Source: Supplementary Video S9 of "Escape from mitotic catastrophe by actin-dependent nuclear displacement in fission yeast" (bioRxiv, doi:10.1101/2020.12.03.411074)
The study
The authors use fission yeast temperature-sensitive mutants that arrest in mitosis, with live imaging, drugs and further mutations, to ask how the nucleus is positioned during mitosis and what the cytoskeleton does in it.

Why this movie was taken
It is a close view, at short time intervals, of actin and the nucleus in one cut7-22 cell. Cut7 is a kinesin-5 needed to build a bipolar spindle; without it cells form monopolar spindles and arrest in mitosis. Cells were grown at 27°C and shifted to 36°C for 2 h before imaging; no drug is mentioned. Green is LifeAct-GFP (F-actin, which in fission yeast forms cables, endocytic patches and the contractile actomyosin ring). Magenta is both Cut11-mRFP (nuclear envelope, also spindle pole body) and mCherry-Atb2 (microtubules), so these share one colour. Single panel, long cell axis horizontal. The printed clock runs from 0.0 to 40.0 min; the exact frame interval is not stated and no scale bar is visible in the two frames seen.

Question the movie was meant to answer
How are F-actin structures and the nuclear envelope arranged relative to each other over time in a cell with blocked mitosis?

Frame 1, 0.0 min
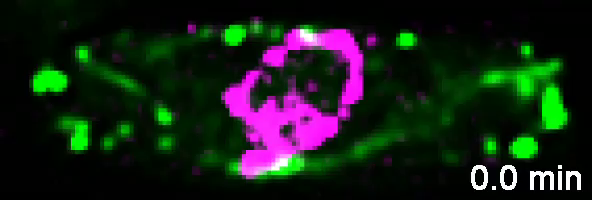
A fission yeast cell divides by closed mitosis: the spindle forms inside an intact nuclear envelope. In interphase, cytoplasmic microtubules push the nucleus to the cell centre, but they largely disappear as the intranuclear spindle forms, so something else may act on the nucleus. Kinesin-5 Cut7 normally slides microtubules apart to separate the two spindle poles. In cut7-22 at 36°C the poles stay together, and the checkpoint prolongs mitosis, giving time to ask whether F-actin holds or moves the nucleus.

Here the nucleus still sits near mid-cell and nearly spans its width. Its Cut11 outline is uneven, and a dense mass fills the half against one long side. That mass is probably a monopolar spindle, with microtubules fanning from unseparated poles, although Cut11 and tubulin cannot be told apart. No long cytoplasmic microtubules are visible, as expected in mitosis. LifeAct marks patches clustered at both tips, sites of endocytosis, and cables running inward. One cable extends from the nucleus's spindle-side edge toward a tip. Actin overlaps the nuclear signal at both lateral cortices, perhaps an early ring cut in cross-section, or cable ends or patches. Overlap shows closeness, not attachment, and one frame cannot show force.

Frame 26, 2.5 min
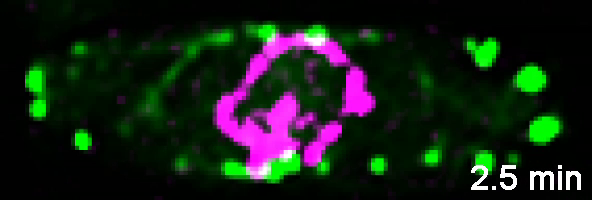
The cell's F-actin remodels within tens of seconds while the nucleus holds its place, so no single cable could act as a lasting tether. The cable that ran from the spindle-side edge of the nucleus toward one tip is largely gone, and a different one now slants inward from the opposite cortex. In other fission yeast work, formins feed cables that are quickly disassembled, and endocytic patches last only about 20 s. Both probably explain the reshuffling here, though filaments leaving the focal plane would look similar.

By contrast, LifeAct persists at both lateral cortices beside the nucleus. This favours a medial ring or its precursors over chance patches or cable ends, although repeated patch formation remains possible. The Cut11 outline keeps changing shape, but the nucleus shows no clear net shift along the cell. The dense mass stays on the same long side without elongating into a bipolar spindle, consistent with continued arrest.

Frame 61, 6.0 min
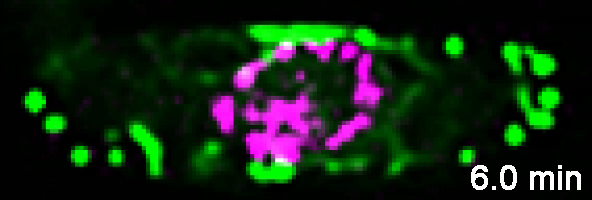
The cell is gathering F-actin at its middle while the nucleus stays put. On the side opposite the dense mass, LifeAct goes from separate spots to a nearly continuous cortical band, which becomes broad only at the end of the interval. Beside the mass it remains a compact focus that has stayed in place for over three minutes, far longer than a single endocytic patch lasts. This strengthens the case for medial ring assembly, but a mature ring seen edge-on should give two similar compact spots. The lopsided band suggests unfinished compaction or added cables and patches.

Cables keep turning over: one briefly touches the nuclear edge, and by 6.0 min several branch beyond the nucleus toward one tip. In other fission yeast work, such cables can feed the ring; any nuclear support here would have to be collective.

The mass looks looser but has not elongated into a bipolar spindle. Gaps in Cut11 probably reflect patchy signal or optical sectioning, not envelope rupture.

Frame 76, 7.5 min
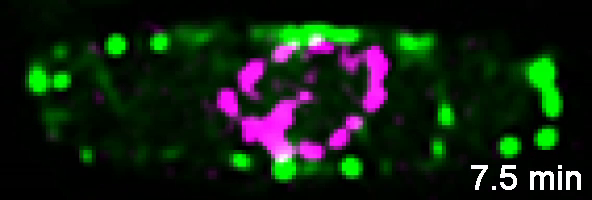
The medial actin keeps its place while its filaments turn over, and the nucleus stays centred beside it. On the side away from the dense mass, the LifeAct band breaks into separate clumps by 6.5 min, then rejoins by 7.0 min and persists. The broad band at 6.0 min was therefore a fluctuation, not steady gathering as I suggested. Beside the mass, the focus shrinks to a small spot but remains. That fits an immature, uneven ring or repeated patch formation at the same site.

A long cable curves around one tip and runs toward the nucleus at 6.5 min, but is gone or out of focus 30 s later. The nucleus does not recoil, again arguing against dependence on any one cable.

The mass condenses into a wedge tapering toward that cortical spot, then extends an arm into the nucleus. This is probably a monopolar spindle with its poles at the narrow, envelope-side end. Their overlap with actin could reflect linkage or simply crowding against the cortex.

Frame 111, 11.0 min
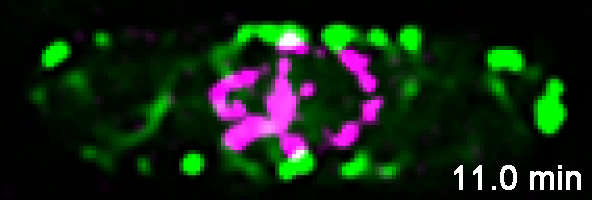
The nucleus stays centred while its monopolar spindle probably sends a microtubule bundle across to the opposite envelope. The wedge changes shape until, by 10.0 min, its arm points at a separate spot under the far cortex. By 11.0 min a bar spans the nucleus crosswise, ending near LifeAct on both sides. Separated poles would also give a bar, as would an envelope fold, since Cut11 shares the tubulin signal, so arrest is likely but not proven by shape.

The spindle-side actin focus, small at 7.5 min, is about twice as large by 8.0 min and stays larger through 10.5 min, and the opposite band shortens before spreading into clumps by 11.0 min. Recovery at the same site favours an immature medial ring, although clustered patches remain possible.

Cables come and go in both halves of the cell. One at 9.0 min reaches the nuclear edge, and another at 11.0 min runs from the medial band past the nucleus toward a tip. With no net nuclear shift, any cable support is probably shared and continually renewed; the medial actin could also help hold the nucleus.

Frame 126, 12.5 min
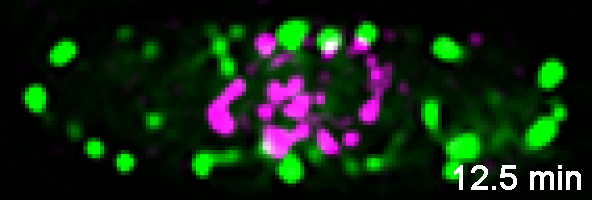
The nucleus withdraws or disassembles the bar that crossed it, which argues against a stable bipolar spindle. By 11.5 min only a faint thread links the dense mass to the far envelope, and by 12.0 min a clear gap separates them. Microtubule shrinkage is the likely cause, though a bundle or envelope fold leaving focus would look similar. The mass is then a broad wedge on its original side, and by 12.5 min it breaks into lumps, probably loosely arranged or partly out-of-focus microtubules rather than spindle disassembly.

The nucleus stays centred whether or not the bar is present, so that link is not needed moment to moment. The spindle-side actin focus remains compact throughout. Opposite it, LifeAct contracts to two close clumps at 11.5 min, the most ring-like pairing so far, then broadens and splits into three spots, so the ring, if it is one, does not mature steadily. A thick cable or chain of patches beside the medial band at 12.0 min is also gone 30 s later.

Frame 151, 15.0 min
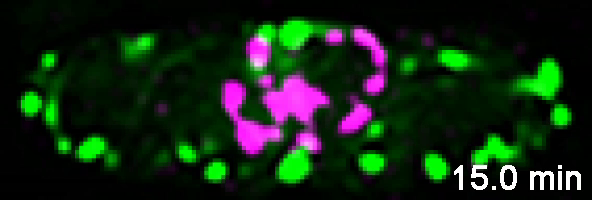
The nucleus stays centred while the cell's medial actin takes on its most ring-like form yet. Opposite the spindle side, LifeAct first spreads into a nearly continuous, cable-linked band by 13.5 min, then by 14.5 min is reduced to one main clump facing the spindle-side focus across the cell; at 15.0 min this pairing persists, with a small spot beside it. The two foci hold the same position along the cell while nearby patches and cables change. That strengthens the case for a ring seen edge-on, though its compaction may again prove temporary.

At 13.5 min an actin strand runs from the band along the nuclear edge, but it is gone or out of focus 30 s later without a nuclear shift.

The dense mass repeatedly joins and fragments, ending as a star near the nuclear middle, with a smaller spot still beside the cortical focus. This fits a rearranging monopolar aster, but weakens my placement of its poles at the envelope-side tip: they could lie on envelope above or below the focal plane.

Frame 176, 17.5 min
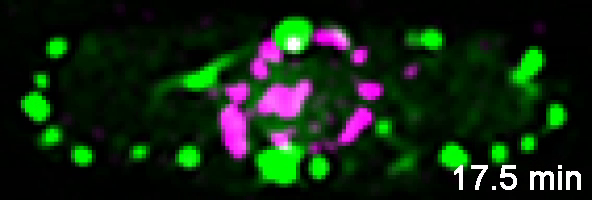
The cell compacts its medial actin into its clearest ring-like pair so far, while the nucleus stays centred. On the side opposite the original spindle side, LifeAct is still a lobed band with a neighbouring clump at 16.0 min, but tightens into one round focus at 17.0–17.5 min, facing the persistent spindle-side focus. The pair does not draw inward, so this is assembly without visible constriction, as expected if the checkpoint is delaying mitotic exit. Single patches would not hold these positions this long, so a ring in cross-section is now the best reading.

Fine cables extend from both foci around 16.0–16.5 min, close to the envelope, and a thick cable in one half at 17.0 min is replaced by one slanting toward the nucleus at 17.5 min. Any cable support is therefore still dynamic, around a steadier medial anchor.

The dense mass fragments, rejoins and ends smaller near the nuclear middle, never elongating: probably a rearranging monopolar aster, partly out of focus. Cut11 or tubulin signal overlaps both foci at 17.5 min, showing proximity but not attachment.

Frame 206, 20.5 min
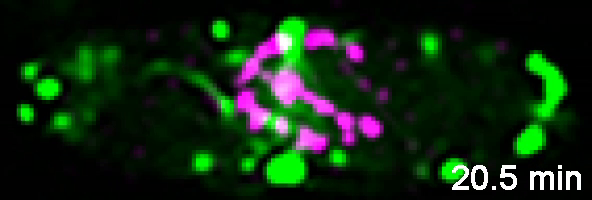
The cell keeps its medial actin in two facing foci, while the nucleus changes shape without a clear net shift. The foci broaden or split briefly, one at 18.0 min and the other at 18.5 min, then recompact at the same sites. This fits a ring that turns over filaments without constricting. By 20.5 min one focus extends inward across the envelope outline, perhaps a cable joining the ring.

On the side facing one tip, the envelope forms a small point, clearest at 19.0–19.5 min, as a faint cable slants toward it. An actin spot overlaps that edge at 20.0 min and a curved cable ends there at 20.5 min, yet the edge has by then drawn back. Contact alone therefore does not show pulling; microtubules inside could also push out the point.

The central mass stays compact, then from 19.5 min grows an arm that reaches obliquely to the far envelope by 20.5 min. A monopolar microtubule bundle is likely, as at 11.0 min, but a short bipolar spindle or envelope fold could look similar.

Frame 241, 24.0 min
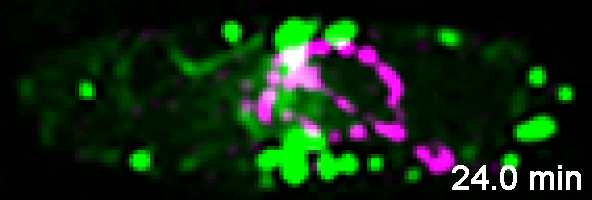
The nucleus begins to leave mid-cell, its midpoint moving about 5% of the cell length toward one tip by 24.0 min, and it sends a protrusion the same way. Both cell tips stay put, so the nucleus itself moves. The cell's medial LifeAct roughly doubles from 21.5 min, and actin bands and cables gather against the retreating side of the envelope, while the cytoplasm ahead of the nucleus holds much less actin than before. This arrangement would suit actin pushing from behind, but does not show force.

The oblique arm of 20.5 min breaks into a row of spots and a thin thread, still in line with the envelope site that bulges from 22.0 min. A microtubule bundle probably pushes it out, as intranuclear bundles do in other fission yeast work (PMC1993828). Cut11 or tubulin signal moves outward quickly until 23.0 min, then slowly. A poorly resolved neck may bridge the gap behind it; a detached fragment or separated pole is possible. The dense mass moves across the cell against one medial focus, not back along the cell, so recoil is uncertain.

A cable pointing ahead of the nucleus at 21.5 min is gone or out of focus 30 s later, so sustained pulling by it is unlikely.

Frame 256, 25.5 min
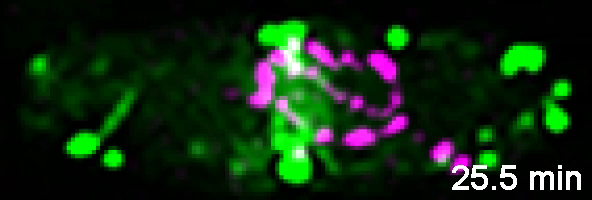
The nucleus stays displaced toward the protrusion: its trailing edge retreats slightly further, by about 2% of the cell length, while its main leading edge holds. The protrusion still creeps outward, at roughly a third of its earlier speed, so the push behind it has probably slowed against a resisting envelope. At 25.0 min the dense mass, a row of spots, the envelope corner and the outer piece fall almost on one line, which strengthens the case for a microtubule bundle inside a tether. By 25.5 min a clear gap returns and the inner thread curves toward the nearby envelope, so the bundle may have buckled, shrunk or left focus; a detached piece remains possible.

The medial LifeAct foci recompact at 25.0 min, then extend inward, with faint signal between them across the nucleus at 25.5 min. This suggests a ring partly crossing the focal plane, or cables there, without clear constriction.

Filaments remain far denser behind the nucleus than ahead of it. A thick cable spans the trailing half at 25.0 min and is mostly lost 30 s later, while another briefly runs along the cortex toward the protrusion. With the nucleus moving so little between frames, neither can be tied to a single step.

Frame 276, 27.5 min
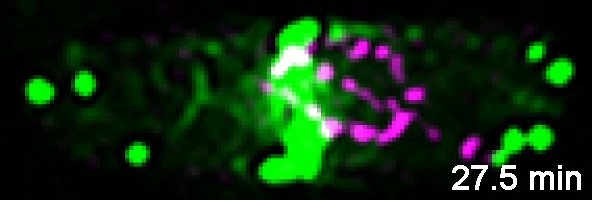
The cell now joins its two medial actin foci through a broad LifeAct band along the nuclear edge facing away from the protrusion. The band is nearly continuous by 26.5 min and keeps that extent through 27.5 min, with its ends still at the cortex, so this is not clear constriction. Probably the near side of a ring has come into focus, or cables have gathered over the envelope. Cut11 or tubulin signal overlaps it.

The nucleus now lies largely on the protrusion side of this band. Its trailing edge has retreated a little further, into the band, while the medial actin itself stays at mid-cell. A band that holds still as the nucleus moves off it could be a platform to push from, but the images show only position.

A long cable reaches the medial actin beside the envelope at 26.5 min, curls into a loop by 27.0 min and is mostly gone 30 s later. Curling suggests buckling or slack, which fits a cable under compression better than one steadily pulling.

The envelope forms a point toward the outer piece at 27.5 min, with a faint spot and thread in the gap. That favours a remaining tether, probably with a microtubule bundle inside, over a detached piece. Actin touches the outer piece only intermittently.

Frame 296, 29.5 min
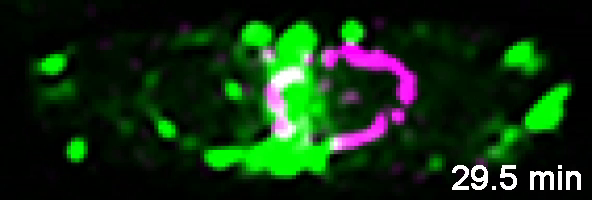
The nucleus loses its visible protrusion and rounds up, probably because the microtubule bundle supporting it shrinks and the stretched envelope relaxes. The inner thread shortens by 28.0 min, becomes a few spots by 28.5 min, and leaves only a faint spot by 29.5 min. As it goes, the envelope point becomes a smooth curve. That fits pushing from inside, but retraction was not captured: the outer piece fades, a last small spot overlaps actin near the tip at 28.5 min, and none is visible at 29.0 min. Its membrane may have been reabsorbed, detached or left focus.

The nucleus does not slip back when the protrusion goes. Its midpoint stays about 7% of the cell length from where it began, so its displacement does not depend on a lasting tether. Cut11 or tubulin signal now arcs around the far side of the medial LifeAct band, so the trailing part of the nucleus appears to extend beneath or through it.

A strong cable runs from one medial focus along the envelope at 28.0–28.5 min, then is largely gone, and the opposite focus spreads along the cortex by 29.5 min. The medial structure persists without clear constriction.

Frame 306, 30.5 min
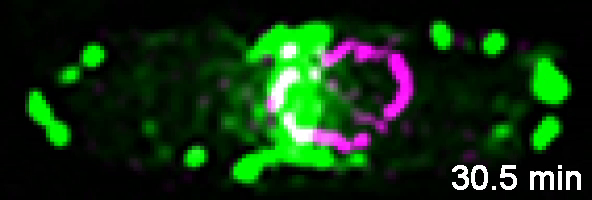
The cell keeps its nucleus in place while actin outside the medial structure turns over almost completely. Cables and cable-like streaks near both tips at 29.5 min are gone or out of focus by 30.0 min, when one tip has almost no patches. By 30.5 min both tips have cortical patches again, as expected from rapid endocytic turnover. No prominent cable reaches the nucleus, yet both its ends hold position, so any continuing actin support more likely comes from the persistent medial structure or from cables too fine to resolve.

That structure's central part is separated from the cortical foci by gaps at 30.0 min, then rejoins them. Both foci remain at the cortex, without clear constriction. Cut11 or tubulin signal still curves along its far side, supporting a nucleus that extends beneath or through it.

The protrusion does not return. Inside the nucleus only short rows of spots and a faint thread are visible, so the spindle may be out of focus, hidden in the overlap or partly disassembled; continued arrest is less certain from these frames.

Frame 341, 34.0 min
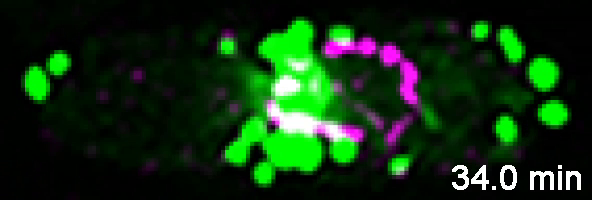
The cell adds F-actin at its middle while its nucleus holds position, still extending beneath or through the medial structure. The short cables fanning from one cortical focus give way by 34.0 min to a thick mass with several round clumps beside it, resembling endocytic patches. In other fission yeast work, patches begin to form at the division site as the ring matures, before it constricts (PMC4833314), so this may be an early shift in that direction. However, both tips keep patches and the cortical foci do not clearly move inward, so neither full relocation nor ring constriction is shown.

Cut11 or tubulin signal within the actin forms straight segments meeting at an angle from about 32.0 min. Probably the envelope is flattened against actin or stiffened by microtubule bundles.

A thin thread inside the nucleus recurs at 31.5, 32.5 and 34.0 min, favouring remaining microtubules over complete spindle disassembly. By 34.0 min it points toward a small envelope corner beside a short actin streak; pushing from inside or pulling from outside could explain this.

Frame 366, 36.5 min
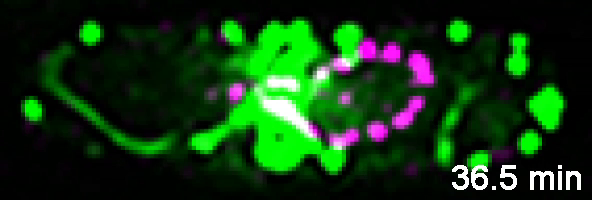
The medial actin now appears to pinch the nucleus, which becomes teardrop-shaped: rounded toward one tip and tapered into the LifeAct structure. From 35.0 min the envelope on one long side slants inward from the cortex. By 36.0 min it meets the opposite side in a narrow V within the actin, and the taper persists at 36.5 min. A small Cut11 or tubulin spot recurs just beyond the actin, perhaps a bit of nucleus passing through. Early ring constriction could do this, and cut mutants are known for septa that cut across undivided nuclei. However, the outer actin clumps remain at the cortex, so thick actin pressing on the envelope is also possible.

The free end rounds by 34.5 min, losing its corner and advancing slightly, then holds. Only spots and a brief thread remain inside, with no bipolar spindle visible. A long cable curves around the opposite tip at 36.5 min, and another arcs near the nucleus without clearly touching it, so neither explains the taper.

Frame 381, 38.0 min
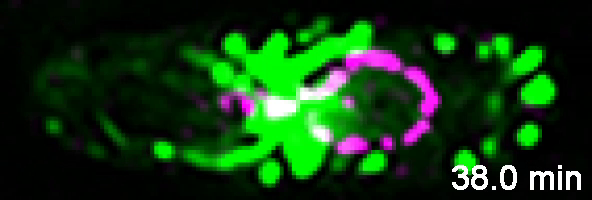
The medial actin keeps the nucleus squeezed into a waist, and more nuclear signal now appears on the far side, which strengthens the case that some nucleus passes through it. Cut11 or tubulin signal there is only spots at 37.0 min, but reaches the overlap zone at 37.5 min and forms a small hook next to it at 38.0 min. By then the envelope's two sides converge on a narrow junction where LifeAct masses from opposite cortices meet. Early ring closure across an undivided nucleus would produce this. However, LifeAct still reaches the cortex on both sides, and microtubules could contribute: in other fission yeast work, they nucleate at the ring late in mitosis.

The rounded free end barely moves, so the nucleus is deformed rather than displaced. Many patch-like clumps crowd the middle at 37.5 min, while the tip beyond the waist loses most actin by 38.0 min. The nucleus-side tip keeps its patches, so polarity has probably shifted only partly toward division. A thick cable joins the medial actin at 38.0 min, too late to explain the taper.

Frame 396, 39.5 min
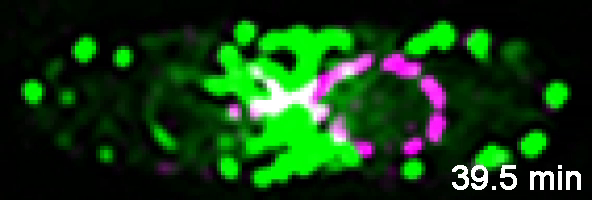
The medial actin continues to squeeze the nucleus at one site, and the envelope now appears to splay out on both sides of it, as expected of an undivided nucleus caught in a closing ring ("cut"). At 38.5 min LifeAct wedges from opposite cortices meet at a narrow junction, with Cut11 or tubulin signal on each side. The junction tilts at 39.0 min, and by 39.5 min the signal forms an X. The far arms never close into an envelope outline, so microtubules nucleated at the ring remain an alternative.

Actin still reaches both cortices, probably because endocytic patches crowd along ingrowing membrane, but no septum marker confirms this. The tip beyond the waist regains patches by 39.5 min, so its earlier loss was not a lasting polarity shift.

The nucleus's free end stays rounded and in place. A faint actin arc curves across the far half from 38.5 min without matching Cut11 signal, so it is probably a cable, and the thick cable of 38.0 min has gone without nuclear displacement.

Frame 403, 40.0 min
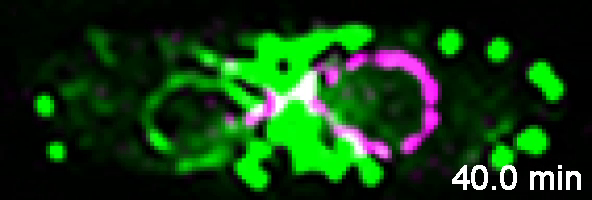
The medial actin still grips the nucleus's tapered end, while actin in the far half now curves into a nearly closed loop, open toward the waist and joined to it by several strands. The arc seen from 38.5 min is part of this loop, which is about as wide as the nucleus. It lacks a matching Cut11 outline, so it is probably cables curving around a round body, perhaps a vacuole; a nuclear lobe with too little Cut11 to detect is possible but not shown.

The X has not lasted: beyond the junction, the Cut11 or tubulin signal is now mainly one short, bent arm with small spots. That weakens my claim that the envelope splays on both sides, though a little nucleus or a microtubule bundle may still pass through.

The nucleus's free end stays rounded and in place, and LifeAct still reaches both cortices. The movie therefore ends with a pinched, undivided nucleus and no visible bipolar spindle; a completed cut is not shown.

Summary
With kinesin-5 impaired, this cell never visibly builds a bipolar spindle; a changeable microtubule mass, probably a monopolar aster, occupies a largely closed nucleus. Endocytic patches and actin cables turn over within about 30 s, while LifeAct at both medial cortices persists. It tightens into ring-like foci at 15.0–17.5 min, roughly doubles from 21.5 min, joins across the nucleus by 26.5 min and is about four times its earlier extent by 34.0 min, while tip actin does not rise.

The nucleus is central until about 20 min and then moves toward one tip. Most of the shift, about 7% of the cell length at its midpoint, happens between 21 and 29 min, as the medial actin builds up; its leading edge advances again from 34.5 min. The medial actin stays at mid-cell. From 22.0 to 28 min the nucleus also extends a protrusion the same way, probably pushed by microtubules, then rounds up without slipping back. From 35.0 min its trailing part tapers into the medial actin, probably an early constricting ring.

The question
Partly answered. Until about 20 min the envelope sits centrally between medial cortical actin sites, touched briefly by cables, with cytoplasmic actin similar in both halves. At 20.5–29.5 min, during the shift, filaments lie mostly behind the nucleus, some meeting its trailing envelope, and few lie ahead. By 34.0 min a thick medial mass overlaps the trailing side. At 40.0 min the nucleus lies mainly on one side, its tapered end in the actin. This order fits ring-linked cables pushing the nucleus off-centre, with constriction squeezing it later. In the study's companion movies, another cut7-22 nucleus shifts off a medial actin band that stays in place, and one treated with latrunculin A, which removes actin structures, changes shape but stays near mid-cell. That supports a need for actin. Force is still not shown: overlap is not attachment, microtubules share Cut11's colour, and these are single cells.

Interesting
First, the temporary protrusion pointed toward the half into which the nucleus shifted, as in the companion cell that shifted. Yet another companion cut7-22 cell sent protrusions both ways, kept its nucleus central and was cut. Microtubules may bias the direction, or it may be coincidence (low confidence). Separate colours for tubulin and envelope, many cells, and brief microtubule depolymerization would test this.

Second, the medial actin may expel the nucleus rather than cut it. The nucleus tapers from 35.0 min, and by 40.0 min only a short arm of Cut11 or tubulin signal remains beyond the junction. Displacement and pinching are well supported; escape is unproven, because the movie ends too early. In a companion cell with a myosin light chain marker, the nucleus cleared the ring plane before the ring closed, so escape is possible. Longer imaging with chromatin, myosin and septum markers, with and without ring or cable formins, would distinguish the outcomes.

Third, cables joined to the medial actin form a nearly closed loop in the half the nucleus left, without matching Cut11 (38.5–40.0 min). They may bend around a vacuole, or buckle while growing from the ring (low to moderate confidence). Vacuole and tagged-formin markers with z-stacks would test this.

